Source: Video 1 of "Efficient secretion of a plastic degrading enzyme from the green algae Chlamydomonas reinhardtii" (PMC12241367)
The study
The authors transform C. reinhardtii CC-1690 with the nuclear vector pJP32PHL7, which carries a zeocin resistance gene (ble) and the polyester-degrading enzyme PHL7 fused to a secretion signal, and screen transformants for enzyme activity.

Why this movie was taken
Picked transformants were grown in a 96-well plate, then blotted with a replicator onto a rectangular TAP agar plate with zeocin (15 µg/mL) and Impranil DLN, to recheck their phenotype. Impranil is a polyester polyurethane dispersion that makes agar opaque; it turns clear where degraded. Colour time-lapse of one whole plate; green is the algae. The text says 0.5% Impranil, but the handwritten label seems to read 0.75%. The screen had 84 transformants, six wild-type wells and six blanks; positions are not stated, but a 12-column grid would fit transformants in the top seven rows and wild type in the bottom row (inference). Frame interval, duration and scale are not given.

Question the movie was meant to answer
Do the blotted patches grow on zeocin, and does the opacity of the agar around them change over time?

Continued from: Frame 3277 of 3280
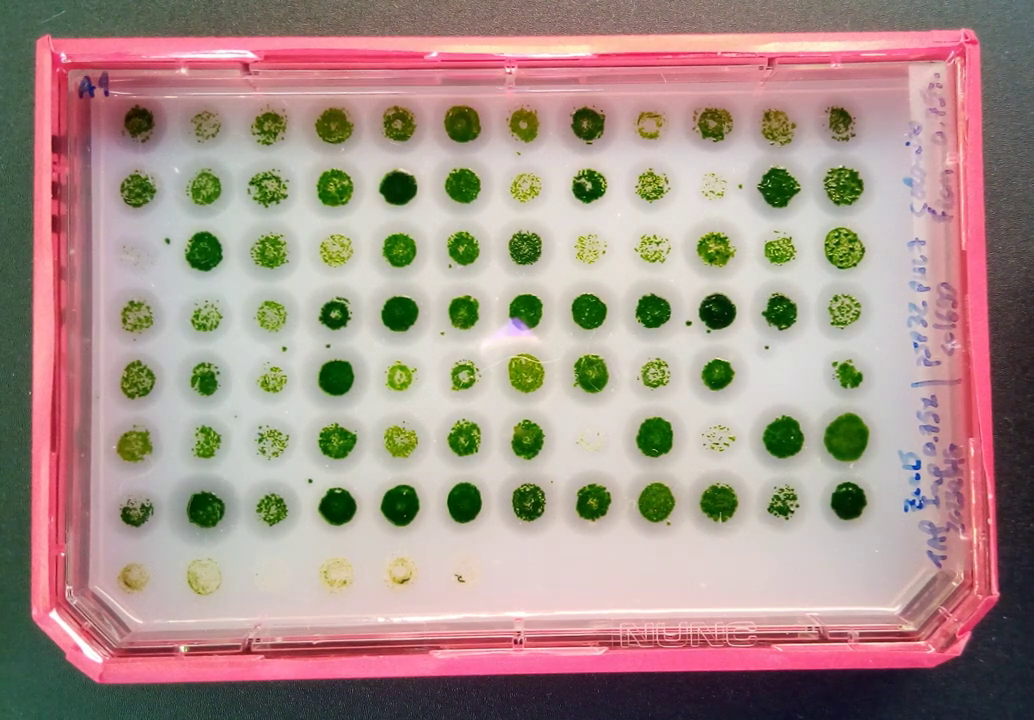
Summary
*Chlamydomonas* transformants made two separable responses: growth on zeocin, which reports Ble protection, and later loss of agar opacity, probably from secreted PHL7 hydrolysing Impranil. No real time scale is given. No patches were visible at frames 1 and 92; by 295 cells had greened on the replicator grid. The typical transformant then doubled its absorption about every 130 frames until about 967, slowed through 1569 and reached a plateau near 2100.

The presumed wild type grew at first almost as fast, fell behind by 855 and peaked between about 1020 and 1610, depending on the patch. It then bleached continuously, to straw-coloured by 2563 and almost colourless in places at 3277.

The first clear halo, around the second seventh-row patch, developed between 1156 and 1569. From then on halos deepened and widened to the end: the typical margin went from about 2% darker than distant agar at 1604 to 4% at 2395 and 9% at 3277. The strongest went from 5% to 19%, its edge moving from about 0.6 to 2.2 mm beyond the cells if the grid has the usual 9 mm spacing. Enzyme accumulating and diffusing after biomass builds would explain that delay.

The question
Growth is answered clearly. Nearly all presumed transformants grew by frame 1604; one fifth-row position stayed blank and one third-row position held only specks. The presumed wild type failed after early greening (855, 1604, 2395, 3277). Its identity rests on position, but sister plates from the same enzyme work use exactly this layout (PMC12002436).

Opacity also changed, clearly and progressively. The agar was milky beside patches at 855, and by 3277 all 79 patches dense enough to measure had halos. Clearing was partial and slow. Blanks, the empty fifth-row position and the presumed wild type showed none.

Whether PHL7 caused this is largely but not fully answered. Halos follow biomass, expand after growth stops, surround patches smoothly and darken all colours about equally, as expected from lost scattering rather than leaked pigment. The near-universal halos would also fit preselection: in a related protocol, colonies already showing halos were picked (PMC11785195). However, dying wild type cannot control for the effects of living cells, and no resistant line lacking PHL7 is identified.

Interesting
1. Halo strength follows cell mass only loosely (rank correlation about 0.45 at the end). Speckled fourth-row patches have distinct halos, whereas the very dense second-row leader and the fourth to sixth seventh-row patches have weak ones. One tiny off-grid colony below the next-to-last fourth-row patch makes its own spreading ring, while others of similar size make almost none (1926 to 3277). The ranking hardly changes from 2395 to 3277, as expected if secretion is a property of each clone. I am moderately confident. Genotyping, PHL7 immunoblots and esterase assays per cell would test this.

2. Presumed wild-type cells gain eightfold or more in absorption from 295 to their peaks before bleaching. In other work zeocin blocks division but not cell enlargement, and viability falls to about 1% after twelve hours (PMC6678277). Growth without division could explain much of this gain, but gains above twentyfold in several patches suggest some divisions as well. Bleaching is clear; the mechanism is a guess. Cell counts, viability stains and replating over time, with and without zeocin, would test it.

3. Many transformant patches become separate microcolonies instead of even lawns (855, 1604). They enlarge until about 2100, and many stay separate to the end. Variable *ble* silencing or mixed picks could leave only some cells resistant, but sparse transfer is equally possible. My confidence is low. Plating equal cell numbers with and without zeocin, then retesting and genotyping subclones, would distinguish these.

